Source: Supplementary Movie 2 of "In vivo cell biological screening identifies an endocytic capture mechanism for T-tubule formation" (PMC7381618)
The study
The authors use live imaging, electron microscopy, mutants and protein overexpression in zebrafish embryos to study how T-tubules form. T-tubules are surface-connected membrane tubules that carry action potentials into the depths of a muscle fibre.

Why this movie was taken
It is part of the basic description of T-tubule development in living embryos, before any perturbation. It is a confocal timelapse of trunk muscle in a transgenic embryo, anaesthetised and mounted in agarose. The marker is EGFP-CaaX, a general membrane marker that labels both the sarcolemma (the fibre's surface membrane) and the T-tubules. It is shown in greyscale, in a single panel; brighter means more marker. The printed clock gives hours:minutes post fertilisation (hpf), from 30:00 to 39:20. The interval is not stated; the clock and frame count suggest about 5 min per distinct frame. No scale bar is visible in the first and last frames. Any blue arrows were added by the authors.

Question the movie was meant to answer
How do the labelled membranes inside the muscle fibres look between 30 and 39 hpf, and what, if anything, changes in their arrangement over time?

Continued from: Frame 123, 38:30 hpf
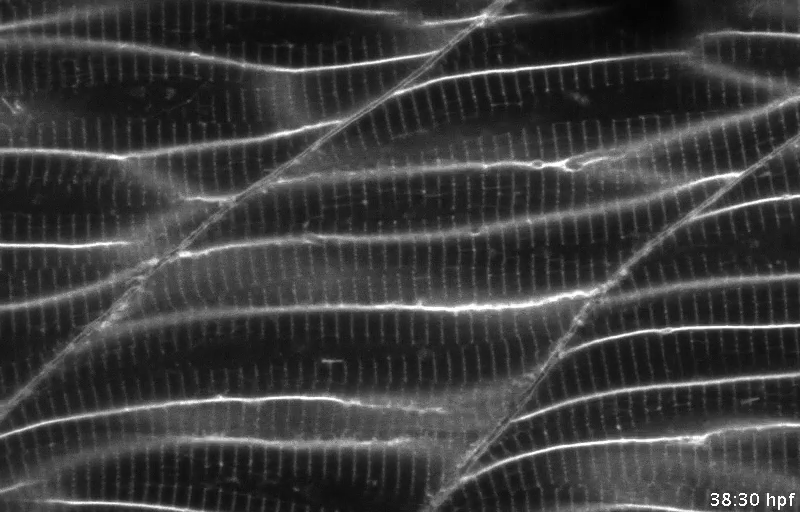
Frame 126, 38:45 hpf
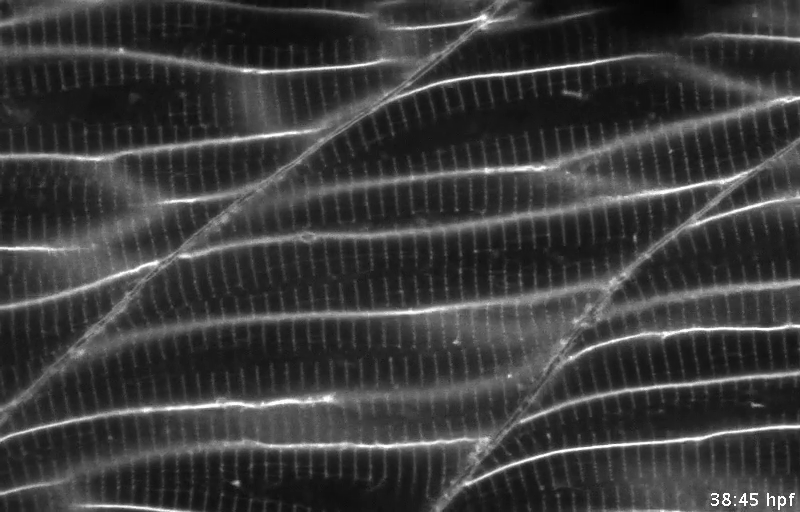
The T-tubules show no measurable inward growth over these 15 minutes. As haze clears from the arrowed central fibre, a narrow gap between tubules from opposite edges is visible again, so the near-meeting at 38:30 was partly a depth effect. The gap is nevertheless only a fraction of a tubule spacing, so this fibre is close to being spanned. Spacing stays regular.

The lengthwise rod at the inner tips in the neighbouring, widest fibre tilts at 38:35, fades at 38:40 and is only a trace by 38:45; it may be leaving the section, moving or breaking down. The upper fibre's core body returns at 38:45 as a bright, hooked rod near its earlier position, so its fading was probably loss of focus.

The looped fork narrows to a simple junction, and the rough central boundary smooths. The long-lived knot on the arrowed fibre's sarcolemma opens into a small closed ring at 38:40 and keeps that form to 38:45, so it is probably a lasting fold or gap between apposed fibres changing shape, not a new structure. Two bright puncta in the widest fibre, one near inner tubule tips, appear only at 38:45, so whether they are traffic or newly exposed membrane is open.

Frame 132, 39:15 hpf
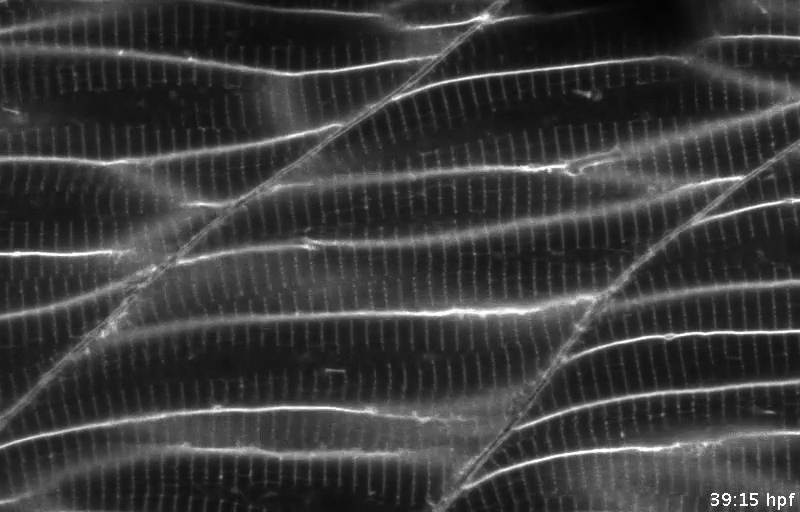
The T-tubules of the arrowed central fibre come close to meeting across most of these 30 minutes, with a narrow, uneven gap between opposite rows. The fuller spanning at 39:15 arrives with haze, so its surface is probably being grazed then. The neighbouring, widest fibre still has an unlabelled core, and spacing is unchanged.

In that widest fibre, a lengthwise rod emerges faintly at 38:50, forms a bracket over neighbouring tubule tips by 38:55, and stays through 39:15. It sits close to where the rod faded by 38:45, so it is probably the same link re-entering the section. It resembles the inner-tip bridges seen earlier in the arrowed fibre when that fibre's rows were shorter, which suggests that each fibre forms such links at its advancing front, though new assembly is not shown.

Of the two puncta there, one is gone by 38:50 and the other fades by 39:00, consistent with traffic or loss of focus. The sarcolemmal ring flattens into a loop, then becomes a bright spur, favouring a changing fold or gap between fibres. The fork regains loops at 39:15, while the upper core body persists.

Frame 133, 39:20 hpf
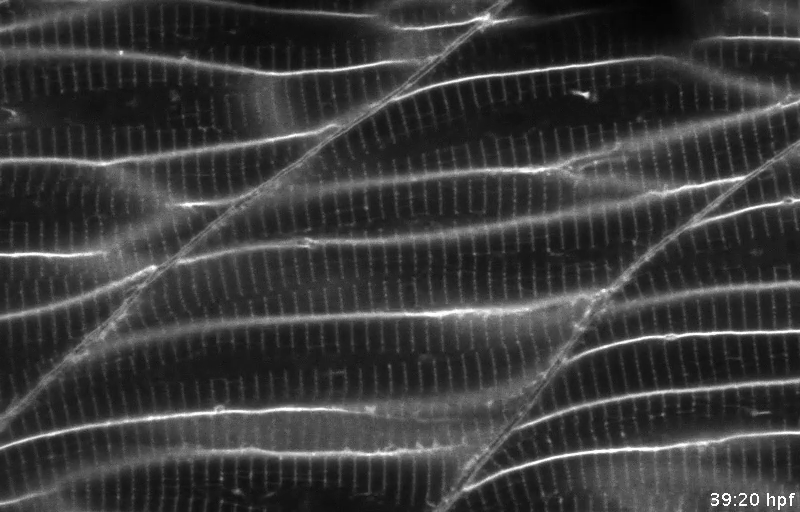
The T-tubules show no resolvable inward growth in this last interval. Haze clears from the arrowed central fibre, and a narrow gap again separates parts of its opposite rows, so the fuller spanning at 39:15 was helped by grazing. Most of its former broad core is nevertheless crossed by tubules. The neighbouring, widest fibre still has an unlabelled core.

The lengthwise bracket in that widest fibre is dimmer, but still spans two neighbouring tubules near their inner tips, and a second box-like link persists several sarcomeres away. Whether these are later removed, as earlier bridges were, lies beyond the movie.

A small sarcolemmal bump bordering that fibre resolves into a ring, and the fork's loops thin, consistent with local folding or a depth change. The upper core body persists, brighter and still unconnected.

By the end, regular transverse rows nearly span one central fibre but not the widest ones, alongside lengthwise links and isolated core membrane. Elongation at fixed spacing is slow and lasts hours, links turn over in about an hour or less, and the fastest changes lie at the surface.

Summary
T-tubules extend the sarcolemma into each muscle fibre so that an action potential can reach its deep myofibrils. At 30:00 hpf, short EGFP-CaaX-marked tubules already project from the surface at regular intervals, probably set by the sarcomeres, leaving wide unlabelled cores. They then lengthen slowly. In the central fibre later arrowed by the authors, a row of 14 tubules deepens from about 1.5 tubule spacings at 33:00 to 2.1 at 36:50, while spacing stays fixed and the fibre profile widens by only about a tenth. In a fibre beside it, tubules deepen from about 0.9 to 1.5 spacings between 30:45 and 34:00. By 38:20 the arrowed fibre, whose core was over two spacings wide at 33:00, has only a narrow gap left. The widest fibres remain unspanned at 39:20.

Lengthwise elements bridge the inner ends of neighbouring tubules as the rows advance. They are temporary: one link lasts from 33:00 to about 34:05, others from about 34:20 to 35:25, and each goes while its tubules stay. Core membrane bodies persist without visible connection, one from 35:30 to the end. Sarcolemmal curls, puncta and fibre boundaries change within minutes, although one knot on the arrowed fibre's sarcolemma keeps its place for hours.

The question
The movie answers this in good part. The labelled membranes form regular rows of transverse tubules rooted at the sarcolemma, and over nine hours the rows reach deeper with unchanged spacing, so existing rows lengthen rather than new ones being inserted. The second change is in lengthwise membrane: links between tubule tips, arrowed by the authors at 35:15, appear and disappear while the transverse tubules persist, so the network becomes mainly transverse by keeping one set and turning over the other. The authors describe these elements as transient, and the frames agree. I saw no link turn into a transverse tubule, and some single losses coincide with small focus shifts. In mouse, by contrast, tubules are mostly longitudinal before birth and turn transverse later [PMC3156648]. One shifting section leaves the membrane source and the timing of complete spanning open: the fullest spanning, at 38:30 and 39:15, was helped by surface grazing.

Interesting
First, the temporary links sit at the inner tips, at the front of growth (33:00–35:30 in the arrowed fibre, 38:20–39:20 in the fibre beside it). They might keep neighbouring tubules in step, or be membrane not yet captured by a Z-line. I am confident that they occur there, less of their role. Fast volume imaging with a Z-line marker would show whether each link is cut, absorbed or merely leaves focus.

Second, neighbouring tubules end at similar depths, within about a quarter of a spacing across 14 tubules at most times, as if sharing an inward front. Myofibril assembly might set it; the study's companion movie reports that structured tubules always accompany myofibrils. I am fairly sure of the pattern, less of its cause. Disrupting sarcomeres locally would test it.

Third, bright membrane bodies last in the fibre core for hours (upper fibre, 35:30–39:20). They could be endosomal stores or tubules connected out of plane. In another companion movie an extracellular tracer is in the T-tubules before it reaches internal vesicles, so a separate endosomal pool is plausible. I am confident that they persist, but not of their identity. Extracellular tracer with EGFP-CaaX, followed by correlative electron microscopy, would test continuity with the surface.

